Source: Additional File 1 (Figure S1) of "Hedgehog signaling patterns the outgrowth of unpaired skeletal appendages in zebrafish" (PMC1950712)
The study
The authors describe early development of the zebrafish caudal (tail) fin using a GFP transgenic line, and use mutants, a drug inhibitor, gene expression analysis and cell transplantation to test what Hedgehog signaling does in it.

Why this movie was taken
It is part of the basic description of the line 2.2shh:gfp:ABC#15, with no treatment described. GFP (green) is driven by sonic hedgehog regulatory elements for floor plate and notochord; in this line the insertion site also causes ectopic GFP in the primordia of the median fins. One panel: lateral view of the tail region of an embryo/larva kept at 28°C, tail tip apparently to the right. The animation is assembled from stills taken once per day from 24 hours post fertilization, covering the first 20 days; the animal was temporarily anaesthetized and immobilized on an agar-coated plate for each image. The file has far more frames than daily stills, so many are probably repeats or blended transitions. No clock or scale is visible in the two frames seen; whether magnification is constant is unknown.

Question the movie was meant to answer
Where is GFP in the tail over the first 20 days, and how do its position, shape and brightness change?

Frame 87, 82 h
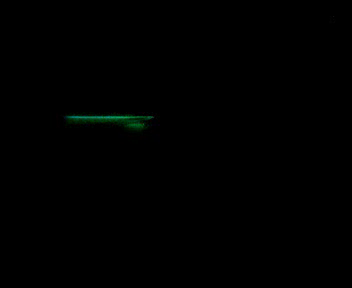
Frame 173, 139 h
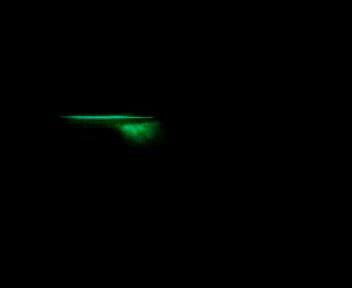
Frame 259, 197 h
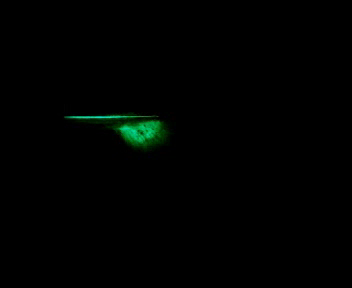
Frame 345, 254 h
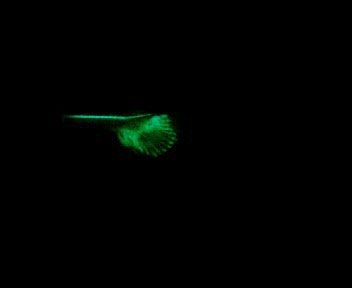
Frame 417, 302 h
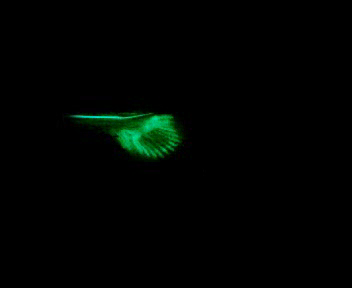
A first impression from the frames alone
The floor plate's GFP steps from thick to thin near the site where the axis bends days later. Seen: from about 89 h the floor plate line is thick and bright trunkward, then becomes abruptly thin and dim over the fin primordium. It stays straight until about 232 h. By 245-254 h it has a sharp hinge, with a thin segment beyond it, at nearly the same axial level as the earlier step. Known: notochord flexion accompanies growth of the ventral hypurals. Inference: the tail end may already be regionalised at 4 days, for example as a less mature or narrower cord, or by primordium-derived signals. The floor plate step would then foretell the hinge. The stills may have been aligned by eye, so the positional match is approximate.

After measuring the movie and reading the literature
Nerve-cord glow thins where tail later bends
In one young zebrafish followed for 20 days, the glowing strip along the floor of the spinal cord becomes thinner and dimmer above the future tail fin, at roughly the level where the tail axis bends up some days later; most other larvae pictured show only a smooth taper, and nothing shows that the thinning predicts or causes the bend.

What the claim needs and does not have comes first. To say that floor-plate thinning foretells the tail hinge needs several fish followed through flexion, with somites or vertebrae as landmarks and optical sections. The paper has one tracked fish and no other movie. Prediction and mechanism are therefore untested.

What is seen: once notochord glow fades, the floor plate is thick and bright along the trunk and thinner and dimmer over the caudal fin primordium. Peak and summed signal fall distally in 18 of 18 sampled frames between 82 and 231 h, and fitted half-width in 17 of 18, though these represent only about 6-7 daily stills. At 104 h the peak falls from about 185 to 92 and full width from about 3.4 to 2 px. Defocus would dim but widen the line.

The first reader's "abruptly" is too strong. The peak falls over 12-19 px in a segment of about 30 px at 86-104 h, compression blocks sharpen edges there, and the 80% level drifts from x=133 to 119 by 231 h. The axis is nearly straight until 231 h, apart from a sub-pixel break at x=106-111.5 around 86-104 h. A clear hinge is then at x=124-127.5 (238-305 h) and x=118-120.5 later. The earlier summed-signal midpoint, about x=121-128, is within 7 px of the first hinge; other criteria miss by up to 15 px. Fitted half-width does not fall beyond the hinge at 254-305 h, where fin GFP is near.

The published stills divide. By eye, a localised change is clear in only 1 of 9 other larvae before the bend (Fig 2C); the rest show smooth taper or little change. After the bend, one separate 14-day larva goes from thick to thin at the bend; the 15-day panel agrees but may be the movie's fish. gfp and shh transcripts weaken tailward at 3 days, in one panel each.

The simplest account is that the cord and its floor plate narrow in the terminal tail, which is also the part that tilts up, so both mark one region. Plain taper with coincidence is a serious rival. A primordium signal is untested; cyclopamine panels with less primordium GFP still show distal thinning in about 3 of 4.

The paper displays the thinning, and the passages read do not discuss it. The nearest later paper opened describes shha in the floor plate and flexion without linking them. What remains new is an approximate correspondence in one fish: worth a measurement, not yet a finding.

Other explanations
(1) Ordinary smooth tail-tip taper plus coincidence, about 30%. For: 8 of 9 other pre-bend larvae lack a clear localised change; the distal segment is only about 30 px, so a match within 7 px is weak evidence. Against: Fig 2H, where the change sits at the bend. (2) Focus, depth, alignment or compression artefact as the main cause, about 7%. For: widefield stills, unknown alignment, block edges 1.33x. Against: peak, sum and width fall together, and distal dimming recurs in separate figures and in mRNA stains. (3) Bleed-through from primordium or notochord GFP, about 3%. For: notochord glow widens the line before about 75 h. Against: the line is thinner above the bright primordium, and line #24 lacks that GFP. (4) Primordium signal thins the floor plate, or the thin zone mechanically sets the hinge: untested, no probability claimed. In cyclopamine panels with reduced primordium GFP the line still thins or dims distally in about 3 of 4 by eye (Fig 5), which gives no support to a signal, but the drug is not specific and the panels differ in framing.

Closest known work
Nearest: PMC1950712 (source, opened): same reporter and stills; displays the thinning without discussing it. PMC12396763 (opened, passages): shha mRNA in floor plate and notochord at 2 and 5 dpf, and upward notochord flexion; no caudal thinning or link to the hinge in the passages read. PMC8077867 (opened, passages): timing of flexion against hypurals in other teleosts; no floor plate. PMC11829759 (opened, passages): spinal cord length along the floor plate in embryos; no width profile. PMC10617989 (opened, passages): central canal and floor plate at 3 dpf; no thickness profile. PMC3517302 (opened, no match for flexion). Left as new: only the approximate correspondence between the thinning and the later hinge in one fish. Ten open-access title/abstract searches did not find it stated; classic staging and caudal skeleton papers could not be reached.

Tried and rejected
Pure defocus: rejected, as peak and width fall together. Bleed-through from primordium GFP: rejected by line #24. Compression blocks: can sharpen the edge, cannot produce the whole fall. Early kink: a sub-pixel break at x=106-111.5 at 86-104 h is present in the fit but is not at the dimming site and may be a thickness effect. The hinge fit detects the obvious hinge at 247-305 h, a positive control. Half-width fits (midpoints x=90-136) were too scattered to place the step; at 254-305 h fitted half-width rises distally (for example 1.2 to 1.4 px), against the "thin segment beyond" at that stage, although fin GFP nearby may contribute. Keyframe detection was noisy and unused.

